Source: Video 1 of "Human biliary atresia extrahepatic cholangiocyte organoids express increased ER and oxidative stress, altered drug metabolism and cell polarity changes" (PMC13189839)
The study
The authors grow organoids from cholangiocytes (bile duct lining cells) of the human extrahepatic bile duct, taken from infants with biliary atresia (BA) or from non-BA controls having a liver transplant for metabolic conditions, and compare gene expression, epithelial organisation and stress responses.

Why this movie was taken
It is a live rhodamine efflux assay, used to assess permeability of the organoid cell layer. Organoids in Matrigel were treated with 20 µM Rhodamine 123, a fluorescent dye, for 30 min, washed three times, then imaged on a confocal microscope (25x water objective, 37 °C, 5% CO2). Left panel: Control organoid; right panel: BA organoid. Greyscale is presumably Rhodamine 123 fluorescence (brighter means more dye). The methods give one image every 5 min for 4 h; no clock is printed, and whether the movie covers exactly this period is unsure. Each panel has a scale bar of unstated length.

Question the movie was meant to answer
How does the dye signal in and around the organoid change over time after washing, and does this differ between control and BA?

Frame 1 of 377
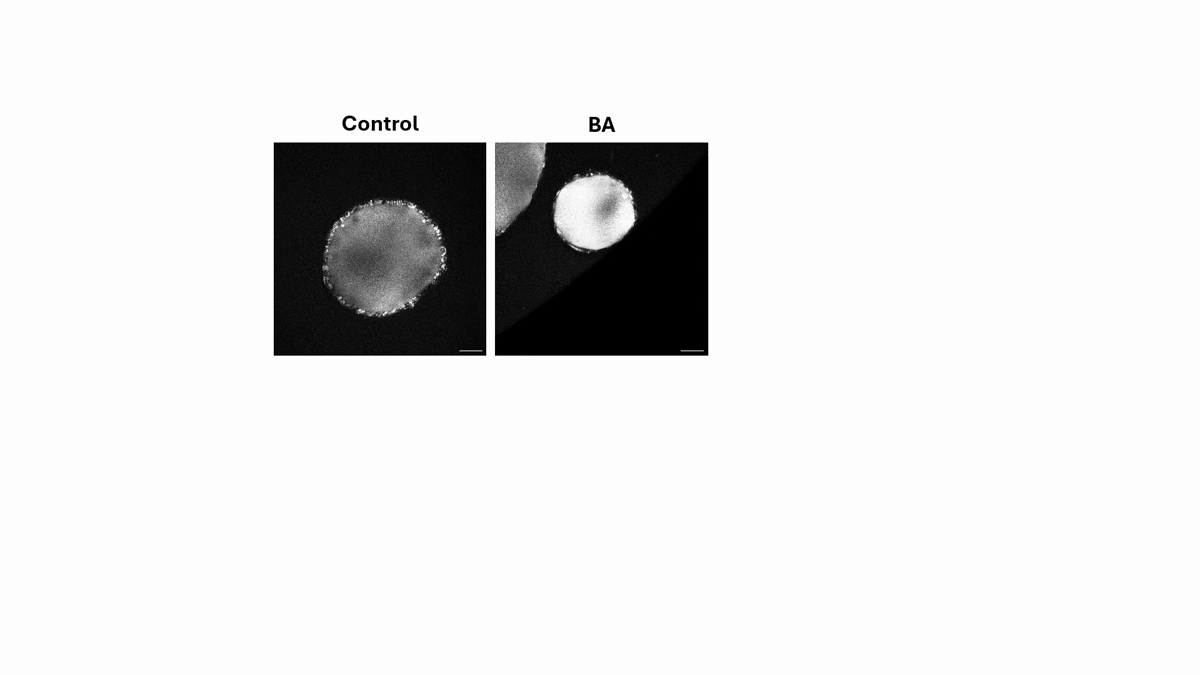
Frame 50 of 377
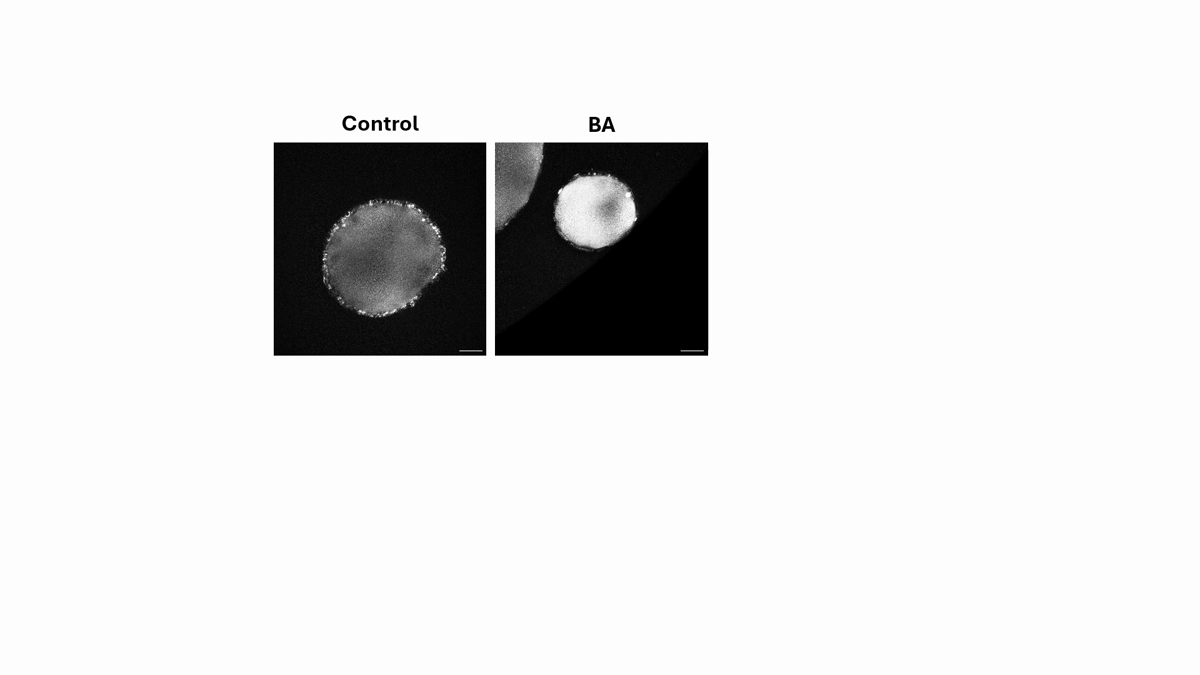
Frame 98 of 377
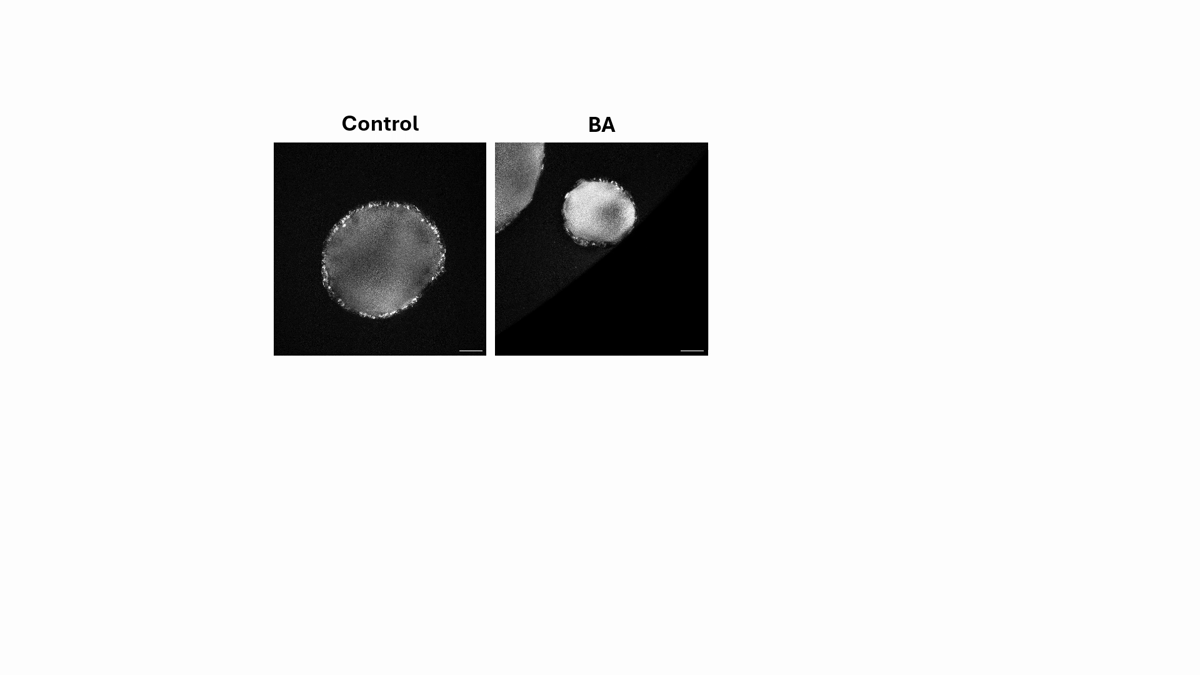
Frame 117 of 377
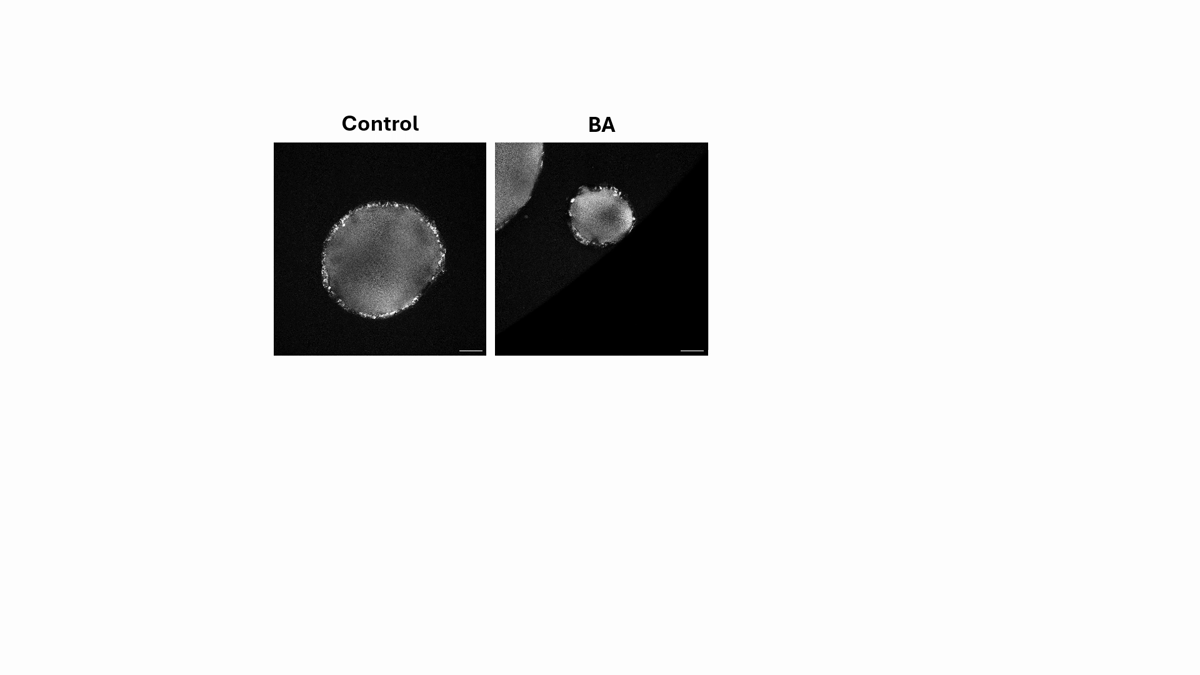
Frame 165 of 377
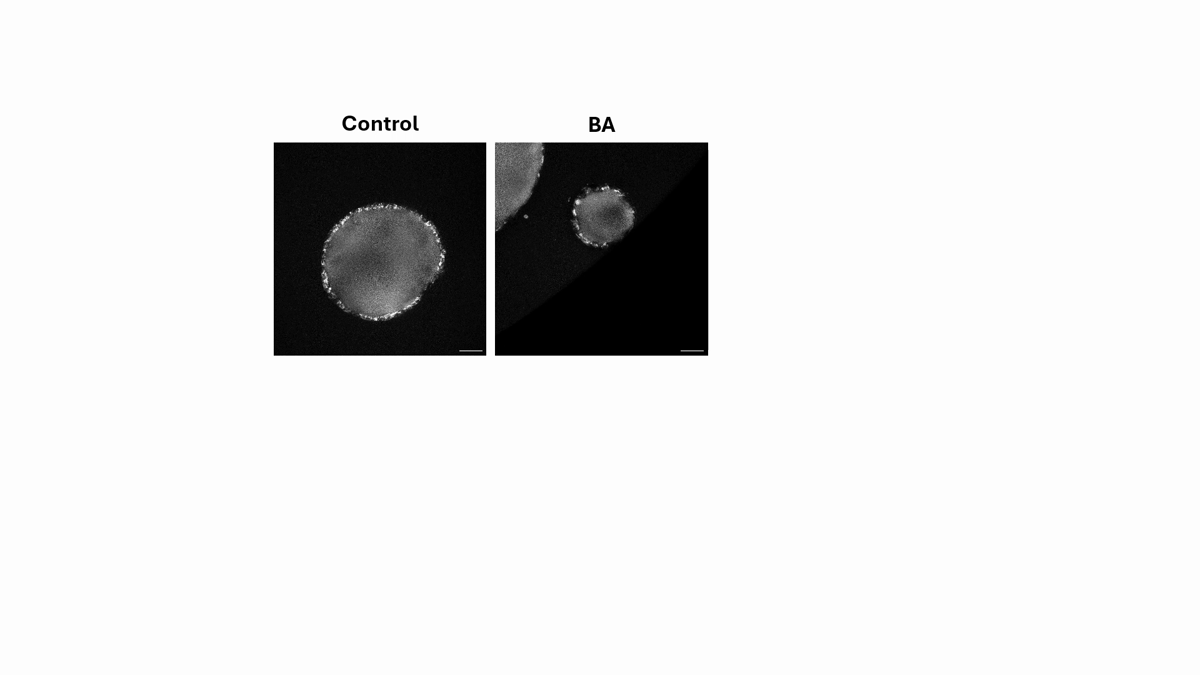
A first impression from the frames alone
One BA organoid collapses abruptly and spills luminal dye into the matrix. Seen: after holding nearly steady for about 90 frames, the organoid loses about a fifth of its outline area between consecutive images. Its lumen dims and the adjacent matrix brightens in the same step; the control does not change. Knowledge: cystic epithelial organoids can swell, rupture and deflate without disease. Inference: the wall or its junctions opened and fluid carried dye out, so barrier loss here is a sudden mechanical failure rather than a steady high permeability. An average efflux curve would blur such an event into apparent leakiness.

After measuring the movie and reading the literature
One bile duct organoid suddenly deflates, spilling dye
In the only film of the dye-leak test, one of two visible biliary atresia organoids abruptly deflates and spills dye mainly from one side, while the other does not collapse and loses only somewhat more dye than the single control.

The decisive tests cannot be run: there is one focal plane, no membrane label, no second movie and one event. What follows describes 1 collapse, in 1 of 2 BA organoids, with 0 of 1 controls.

Cystic cholangiocyte organoids pump Rhodamine 123 into a closed lumen, so its brightness reports both pumping and the soundness of the wall. The paper uses this movie to illustrate greater leakage in BA.

The event is real. The file holds 62 images, each repeated about six times. For 16 images the smaller BA organoid changes slowly (area -5%, lumen -9%). Then area falls 19% and 16% in successive images, against an earlier step scatter of 0.3%, and the lumen dims by 12% and 16%, reaching 40% of its pre-event level by image 26. The matrix brightens in the first step by 30% at the lower left, 18% at the left and 11% above, and is nearly back by image 20; control matrix does not rise. The lumen dims first at the lower side. Two matrix specks stay sharp and in place.

The best account is a local opening of the wall with outflow and deflation, about 80%. The opening is inferred. Continued dimming at near-constant size suggests exchange through an opening for some tens of minutes. Later re-brightening, from 81 to about 110, may mean resealing and renewed pumping, or only a changed optical section.

Measurements against it must be stated. In the same image the second BA organoid's visible area rises 8% and its brightness 6%, then area returns. That could be a tilt or focus change, or a gel moving as the cyst deflates; its wall shifts about 2 px toward the cyst. The spill is not purely one-sided. Before the event the organoid fades less than the control in percent but slightly more in grey levels, so normal permeability beforehand is not shown.

For the source paper the useful point is narrow. Supplementary Figure S4 gives only first and last images of these organoids. The large difference it shows comes from one abrupt event. The second BA organoid does not collapse; it ends 24% down (19-37% by region) against 20% in the control, so a modestly greater loss there is not excluded. No counts across organoids were found, so the movie cannot show or deny a disease effect.

Sudden collapse of small organoids with outflow is known in pancreas and cholangiocarcinoma (PMC7903752), and Rhodamine 123 loss after drug injury in cholangiocyte organoids is known (PMC10935784). What remains new is one dye-visible case in a BA extrahepatic organoid.

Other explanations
1. Shift or tilt out of the focal plane. For: neighbour's visible area +8% and brightness +6% in the same image. Against: specks and field edge hold, the matrix plume is lopsided and transient, and the organoid keeps dimming after its size settles. About 7%.
2. Active contraction expelling fluid through junctions, without initial wall failure. For: the outline becomes crumpled. Against: lopsided spill; the culture medium lists the ROCK inhibitor Y-27632, though its presence during imaging is not stated. About 10%. Junction opening and tearing cannot be told apart.
3. Steady paracellular leak as the main loss. For: slow fading before the event, similar in grey levels to the control. Against: single-image steps about 60 SD (area) and 20 SD (brightness) above earlier scatter. Under 3%.
4. Bleaching, clipping, laser change or splice. Against: control does not step, neighbour brightens rather than dims, clipping 0% at the event. Under 1%.
5. Trigger: laser or dye toxicity, cell death, contact near the edge of the field, or weak junctions due to disease. All untested; the film cannot rank them.
6. Late re-brightening as wall signal or a changed optical section rather than re-pumping. Not excluded, about 50%.

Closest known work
Nearest: PMC7903752 (opened in passages). Mouse pancreas and human cholangiocarcinoma organoids inflate, suddenly collapse and re-expand; events last 30 min to 2 h, are commoner below 400 um, and are modelled as shell rupture with outflow of liquid. Same: abrupt deflation of a small cystic organoid. Left as new: a dye-visible spill in one non-tumour extrahepatic BA organoid, and its being the event behind the paper's leakage illustration.
PMC10935784 (opened in passages): Rhodamine 123 loss from intrahepatic cholangiocyte organoids after chlorpromazine over 24-72 h. Same dye and barrier reading; drug-induced and day-scale, no single rupture in the passages read.
PMC7200694 (opened for keywords): same group's biliatresone spheroids; no matching assay in the passages found.
Not opened, abstract only: PMC12807866 (permeability lowers lumen pressure in pancreatic organoids), PMC11196525 (BA bile duct cultures).
Ten searches of open titles and abstracts found no report of such a collapse in BA or other extrahepatic cholangiocyte organoids.

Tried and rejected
Precursor leak at the breach site: lower/upper lumen ratio falls about 1.01 to 0.92 over images 9-16, but the lower wall drifts inward then, the control's ratio drifts too (1.08 to 1.23), and no matrix rise precedes the event. Not claimed.
Strictly one-sided spill: rejected; upper sectors also rise about 11%. Only the lower-left excess is claimed.
Neighbour as tight as the control throughout: weakened; end loss is 19-37% by region, and after image 16 it loses 11.7 grey levels against 6.0 in the control.
Collapsing organoid less leaky than control beforehand: true in percent (8 against 14), reversed in grey levels (17.8 against 15.7). Not claimed.
Pinned right wall: near-zero shift from 345 to 75 degrees, but partly hidden by the field edge. Not claimed.
Bright body appearing beside the neighbour from image 18: no link shown. Neighbour brightening as dye uptake: cannot be told from movement.
The first flank region lay in the black field and was replaced. No dye budget: one plane, unknown display scaling.

